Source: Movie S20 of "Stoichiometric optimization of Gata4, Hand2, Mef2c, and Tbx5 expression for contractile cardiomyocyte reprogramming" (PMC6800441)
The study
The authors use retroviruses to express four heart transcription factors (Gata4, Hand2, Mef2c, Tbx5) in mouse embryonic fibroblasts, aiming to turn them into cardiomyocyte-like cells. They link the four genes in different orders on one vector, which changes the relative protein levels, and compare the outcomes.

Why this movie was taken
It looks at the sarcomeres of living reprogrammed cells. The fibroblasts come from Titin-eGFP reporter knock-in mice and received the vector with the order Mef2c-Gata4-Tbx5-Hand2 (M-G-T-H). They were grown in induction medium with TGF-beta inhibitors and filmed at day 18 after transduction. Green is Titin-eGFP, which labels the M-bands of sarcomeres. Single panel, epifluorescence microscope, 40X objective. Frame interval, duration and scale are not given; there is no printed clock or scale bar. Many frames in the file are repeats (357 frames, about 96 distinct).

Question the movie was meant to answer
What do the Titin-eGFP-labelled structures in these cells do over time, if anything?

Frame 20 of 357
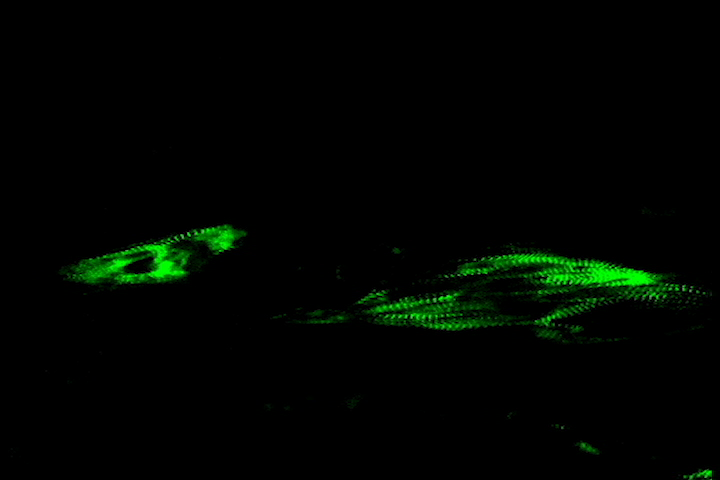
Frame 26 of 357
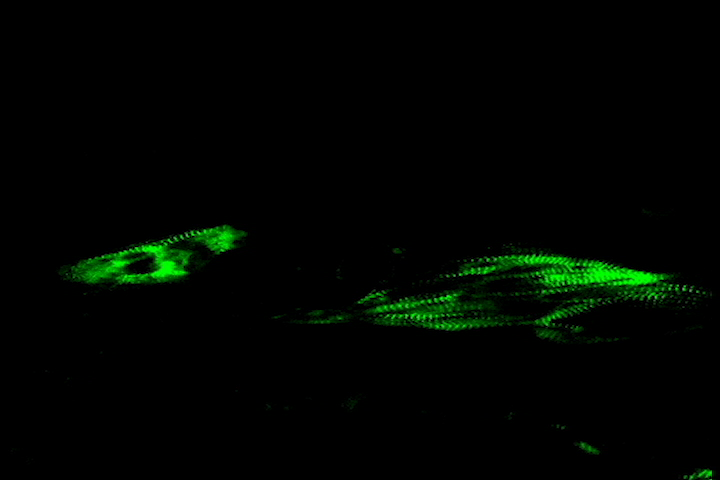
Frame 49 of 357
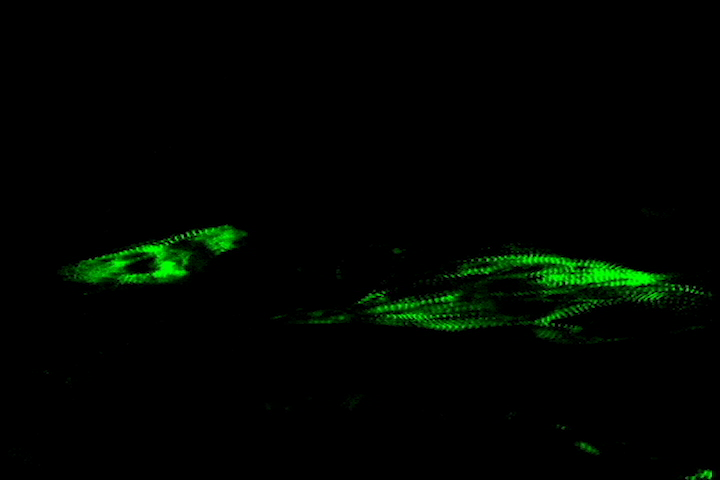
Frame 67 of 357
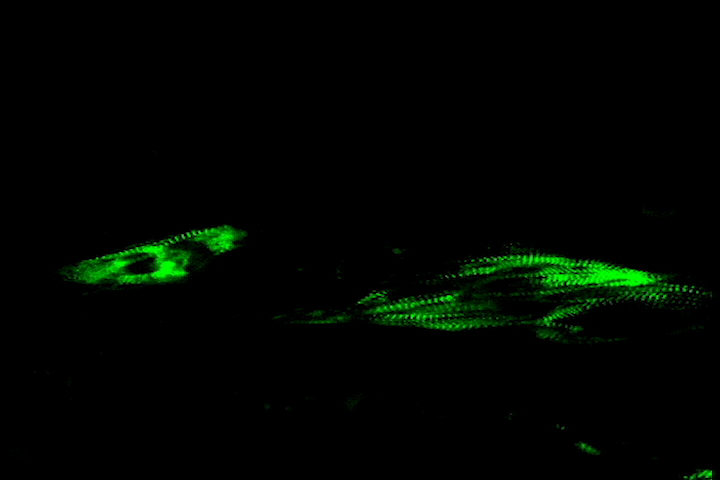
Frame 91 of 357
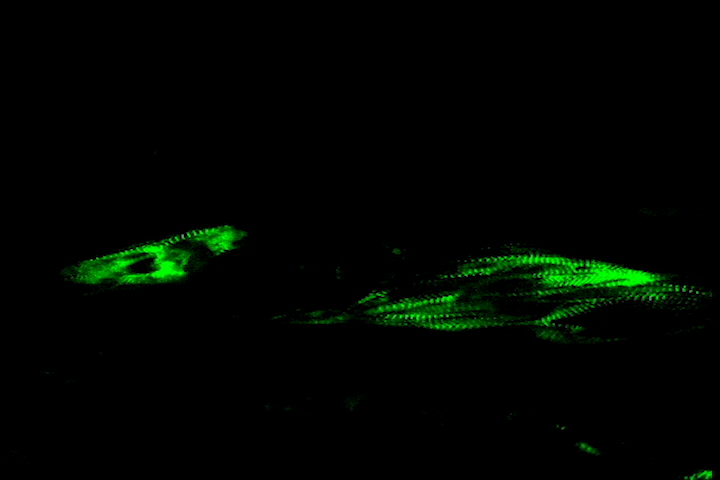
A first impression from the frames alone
The fork is tugged in opposite directions, suggesting that myofibrils in series do not all win the pull at the same time. Frames: the fork is displaced away from the neighbour at 140 and toward it by 146, a swing of nearly one sarcomere, and is back near rest by 157. When it moves toward the neighbour the lower bundle slides toward it and the angled myofibril looks slim and straight; at 140 the angled myofibril looks broader and bowed. The fork and part of the lower bundle lie at the same level, so with horizontal rows they are recorded almost together and their convergence is hard to explain by row timing. Established: when contractile units in series differ in strength or timing, stronger ones stretch weaker ones. Inference: the lower bundle may stretch the angled myofibril in one phase and be outpulled in another, through uneven activation, local calcium release or delayed spread. The bow itself could be drawn by row-by-row recording of a moving oblique fibre.

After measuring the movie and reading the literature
Linked muscle fibres pull a fork both ways
In one beating heart-like cell made from a fibroblast, the point where several contractile fibres meet shifted one way in some snapshots and the opposite way in a few others, so linked fibres probably do not all shorten together, as is already known in stem-cell-derived heart cells; whether one fibre actively stretches another was not shown.

The test that would settle this finding failed: M-band spacing was too noisy to show one segment lengthening while another shortens. Nor do the fork and lower bundle oppose each other systematically. Clear opposite motion occurs in 2 of 30 images, against 1.9 expected by shuffling. What remains is narrower, but real.

The place is a fork in one reprogrammed cell territory, where a thin strand from a lower bundle meets an angled myofibril. The file holds only 30 distinct images, played twice. In 5 of 30 the fork is more than 1.5 pixels from rest: left in 2, right in 3. It sits 4.25 pixels right at 140, 2.5 left at 146, and is back by 157. Static objects scatter by about 0.2 pixels. The swing is about one M-band spacing, and a smoothed measure that ignores striations agrees.

The distance between fork and bundle, measured at the same rows, shortens in 6 and lengthens in 3 of 30 images. Row-by-row recording cannot create that, although it may shape the bow and the reversal within nine rows at 140. Such recording is suggested by S19, where disturbed rows coincide across 180 pixels, but the main movie and S22 do not show this at that distance. The bundle's shift is less certain than the fork's, because it approaches half a striation period.

The angled fibre is thinnest in the two images where the fork goes left, more than a rigid shift of the picture would give. Part of the overall link between width and position is geometric. At 140 it is broad, but its bow is ordinary, and the bundle moves the same way as the fork.

The best reading is non-uniform shortening of connected segments. A staggered beat caught at different phases explains it as well as a contest does. Active stretch, local calcium release and delayed spread are untested. In S19, S21 and S22 a minority of moving bands go both ways (14 of 131, 9 of 82, 9 of 52), but none contains a matched fork.

The source text, supplement legends and Figs 2 and 3 do not report or plot this. Tug-of-war between serial sarcomeres is documented in human stem-cell-derived heart cells, and asynchrony is allowed for in SarcTrack. What is left as new is the setting: one branch point in a reprogrammed mouse fibroblast, seen in a handful of images. It is a modest case of known behaviour.

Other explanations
1) A travelling or staggered beat with no competition, sampled at different phases: about 0.4 as the detailed cause. Fits the two-way motion and the lack of systematic opposition; not separable from switching winners.

2) Independent motions of fork and bundle pulled by different neighbours, including a separate cell: about 0.2. For: rho 0.08 and opposition at chance level; cell borders are unlabelled. Against: angled-fibre width follows fork position.

3) Row-by-row recording alone: about 0.12. For: in S19 disturbed rows coincide at least 180 px apart (0.27, shuffle maximum 0.11), fading by about 40 rows; main movie 0.107 at 90 px or more (shuffle maximum 0.049), but 0.012 at 180 px, within chance. S21 at 180 px is marginal (0.033, shuffle maximum 0.029) and S22 nil (-0.007), so scanning is suggested, not proved. Against: fork and bundle share rows. It may shape the bow and the nine-row reversal at 140.

4) Blended frames, loop, drift, focus: about 0.02; blends excluded, static objects move less than 1 px in x, mean intensity 4.9 to 5.1.

5) Striation aliasing: excluded for the fork by envelope; possible for the bundle, whose +3 px is near half a period. The envelope measure for the bundle's right end hit its limit at 146 and could not settle it.

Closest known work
Nearest, opened in passages: PMC13574337. In hiPSC cardiomyocytes, sarcomeres in series compete in a tug-of-war, with elongation past rest. Same: serial units do not shorten together. Differs: human iPSC cells, patterned gels, single sarcomeres tracked at high speed; dated after the source paper. Left as new here: only the setting, one branch point in a reprogrammed mouse fibroblast, without proof of stretch.
PMC6485312 SarcTrack (opened in passages): allows for asynchronous sarcomere contraction in hiPSC-CMs; no fork.
PMC6482135 (opened in passages): same group, Titin-eGFP contraction movies of GMT or GHMT cells; no synchrony analysis in the passages read.
PMC13057215, PMC9013801: search abstracts only, uneven sarcomere length in heart cells. Kobirumaki-Shimozawa 2021 and 2024 and Li 2023: seen only as references, not read.

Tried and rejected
M-band spacing per frame: too noisy. Systematic fork-bundle opposition: not found, 2 of 30 against 1.9 by chance. Angled-fibre width against fork shift in a fixed window: partly geometric, a rigid-shift control gave rho 0.59. Narrow-band |dx| correlation in the main movie: near zero, replaced by match loss with a shuffle null. Vertical periodicity within frames: weak second bumps, no frame time claimed; systematic drift of events between frames: no clear slope. Envelope lag of the bundle's right end: hit the search limit at 31 and 146. Two-direction count in the main movie (42 of 74): discounted for saturation and striation ambiguity.

